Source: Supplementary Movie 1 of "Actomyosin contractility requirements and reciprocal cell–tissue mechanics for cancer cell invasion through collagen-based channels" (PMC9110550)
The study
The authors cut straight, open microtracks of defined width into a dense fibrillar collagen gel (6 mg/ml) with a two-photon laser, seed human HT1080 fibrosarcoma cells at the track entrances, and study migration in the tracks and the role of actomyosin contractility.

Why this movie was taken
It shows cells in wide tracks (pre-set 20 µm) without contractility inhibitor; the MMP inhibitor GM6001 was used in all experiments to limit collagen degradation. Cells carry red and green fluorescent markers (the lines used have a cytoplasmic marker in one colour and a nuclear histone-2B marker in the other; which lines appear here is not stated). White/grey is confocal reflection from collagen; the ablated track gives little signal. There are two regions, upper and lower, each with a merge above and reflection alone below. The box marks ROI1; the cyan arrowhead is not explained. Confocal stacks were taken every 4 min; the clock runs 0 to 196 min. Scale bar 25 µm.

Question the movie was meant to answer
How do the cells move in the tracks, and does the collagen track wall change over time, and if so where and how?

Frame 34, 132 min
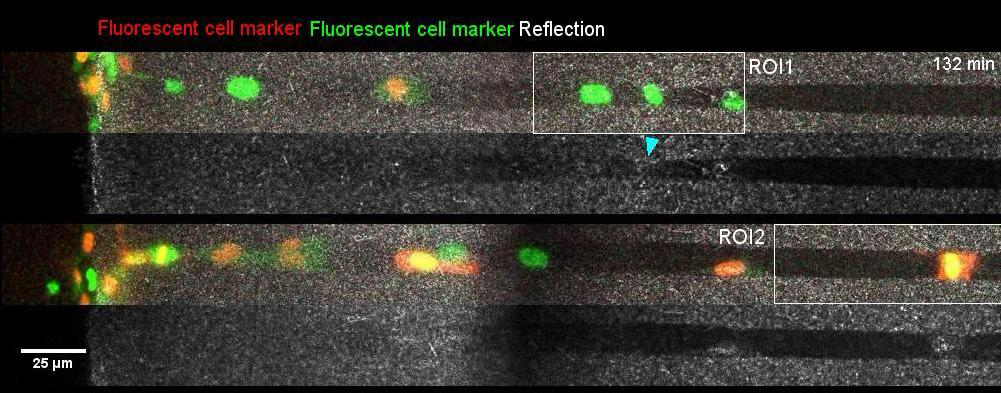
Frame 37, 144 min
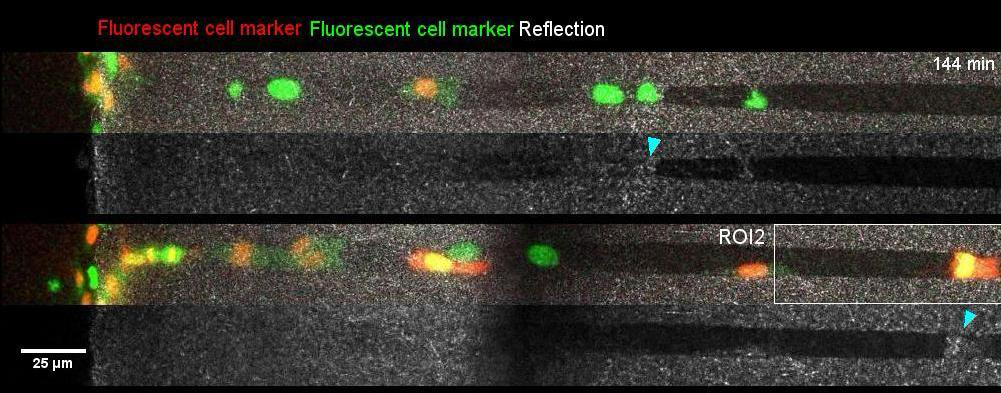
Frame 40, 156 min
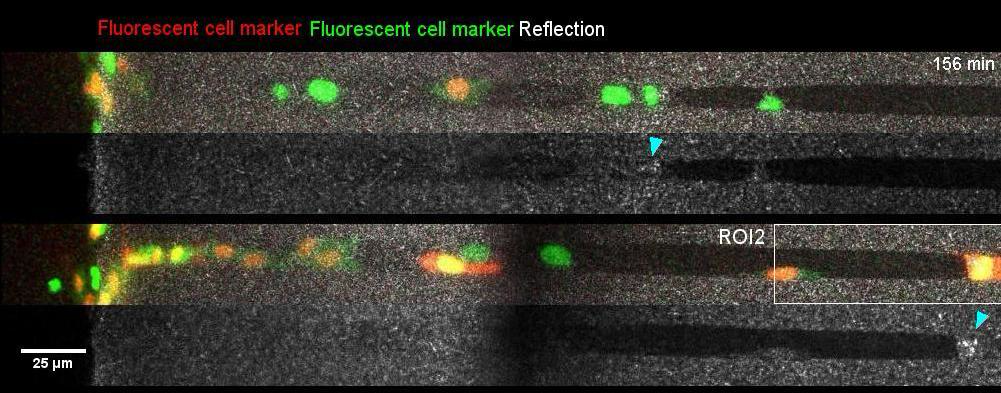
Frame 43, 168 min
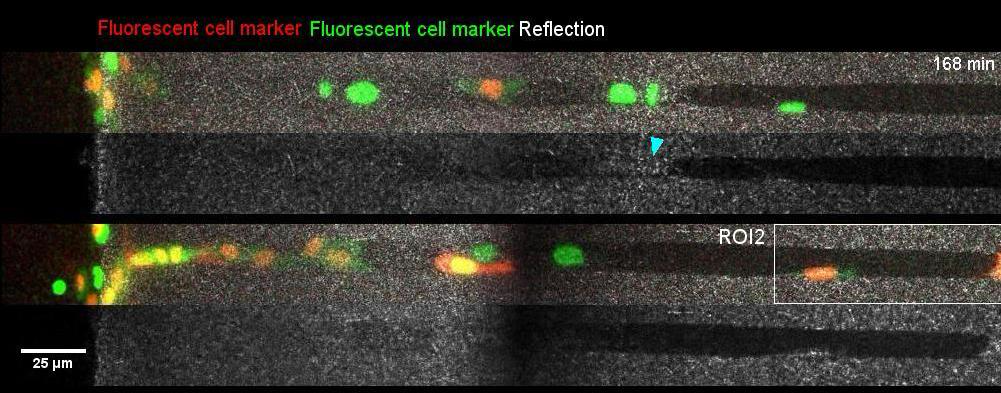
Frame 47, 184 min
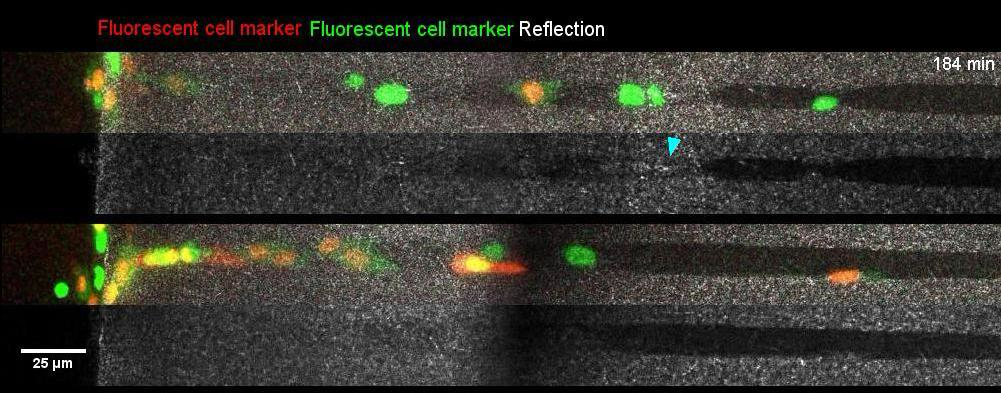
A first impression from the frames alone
The second upper nucleus turns transverse to the track, looks progressively smaller, and is finally displaced toward one wall. In the frames, this nucleus starts as a plain oval, becomes narrow and taller across the track than along it by about 156-168 min, sits against the third nucleus by 184 min, and at 196 min is a small body shifted to one wall while the third nucleus occupies the middle. Confined nuclei usually lengthen along a channel. Inference: it may be compressed end to end between gathered collagen and the pushing follower, then squeezed aside. Rotation, defocus or early nuclear damage could look similar.

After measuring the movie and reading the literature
A nucleus turns crosswise in a track
One held-up tumour-cell nucleus turns from lying along a collagen track to lying across it as another cell closes in; one lone cell nearby also turned its nucleus crosswise, so whether the first was squeezed or only tilted cannot be told.

Two of the four nuclei followed in this movie turn crosswise to their track. The upper second nucleus is the one reported. Its long axis swings from about 30° to 75-86° between frames 33 and 44, and its length along the track falls from 23 to 15 pixels. Three thresholds and the authors' single-plane view of the same cell agree. The upper first and third nuclei never turn.

The rest of the observation is weaker. The nucleus does not shrink progressively: it narrows until frame 43, recovers by frame 45 and narrows again by frame 48. Scaled to its own brightness, the projected area drops only about 12% and returns. The shift to one wall is seen in the last frame alone, where part of the nucleus appears to merge with its neighbour.

The cause is untested. It would take depth information, a cytoplasmic marker and several stalled cells with and without followers; there is one such event and no depth. The partial evidence points both ways.

For squeezing: between frames 37 and 43 the nucleus narrows in step with the approaching follower, its front edge held still while its rear edge advances (rho 0.96, seven frames). The third nucleus shortens too, and the second narrows again once they touch.

Against simple squeezing: the follower closes most of the distance earlier without effect, and from frame 43 to 46 the nucleus widens as the follower comes closer. One lone cell in the lower track, touching both walls and with no other cell within 200 pixels, also turns its nucleus to 60-84°. That shows a follower is not needed for the turn. It does not show that a follower is not needed for the narrowing, since that nucleus lost no area. Nor is wall contact enough, because the first upper nucleus stayed lengthwise in contracted track.

I favour tilting of a flattened nucleus, at about even odds: its long axis stays roughly constant while the short axis falls and recovers, and its angle moves back and forth. Squeezing is at about one in four.

The paper reports cells bridging and narrowing wide tracks and plots nuclear diameter, but nowhere this turn. Of the papers opened, the nearest outside it describes nuclei losing lengthwise shape in wide channels in one of two cell types. What is left as new is a single crosswise, reversibly narrowed nucleus, and a lone second one that turned without narrowing.

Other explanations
A. End-to-end compression between follower and collagen: about 27%. For: f37-43 rho 0.96; rear edge advances 198 to 215 px while the front stays at 234-235 px; nucleus 3 also shortens, 53 to 47 px at f38-43; force could pass through unseen cytoplasm. Against: recovery at f43-46 as the follower comes closer; frame-to-frame change in distance and width not positively related (rho -0.40, p 0.08); 1 event.
B. The cell's own contraction while pulling the walls: about 13%. For: the paper measures pulling and its graphical abstract draws actomyosin acting on the nucleus. Against: nucleus 1 stayed lengthwise under similar narrowing; the drawn force is lateral, which would lengthen the nucleus.
C. Mixture, or death or rupture: about 10%. No fragmentation is seen before f50; nothing after it can be seen.
Measurement effects, not exclusive: dimming explains part of the apparent size loss; overlap probably explains part of f50. Pure defocus is unlikely, because fluorescence is stated to be maximum-projected (stated generally, applied to this movie by inference).

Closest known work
PMC9110550 (source, opened): nearest; same cells, cells bridging and narrowing wide tracks, nuclear minor diameter. Left as new: one crosswise, reversibly narrowed nucleus ahead of a follower, and one crosswise nucleus in a lone bridging cell. PMC6563141 (opened, passages): in 20-50 µm channels L929 nuclei are isotropic while MSC nuclei stay elongated, so loss of lengthwise shape in wide channels is known for one cell type; no crosswise turn or follower in the passages read. PMC11338266 (opened, passages): MDA-MB-231 nuclei in compliant hydrogel channels, transient volume loss up to 11%, pulling and pushing forces; channel walls, not a follower, confine the nucleus. PMC10753497 (opened, passages): MV3 melanoma jamming in collagen clefts, same group; no single-nucleus turning in the passages read. Six searches of titles and abstracts gave no closer paper; an unsearched full text could hold one.

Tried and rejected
Fixed-threshold area as size: confounded by dimming; replaced by a brightness-scaled threshold. Apparent narrowing of the lower nucleus at a high fixed threshold, 212 px at f33: gone with a scaled threshold. Gap between nuclear edges: grows when the nucleus narrows, so replaced by follower front to nucleus centre. "Flattening simply relaxes on contact": rejected, because it narrows again at f46-48. Movies 3 and 4 orientation counts, 13% and 7% of elongated control nuclei over 60°: coarse and not validated, not used. Main-movie scale bar was not detected, so micrometres are only from the ROI1 bar (20 µm, about 50 px).

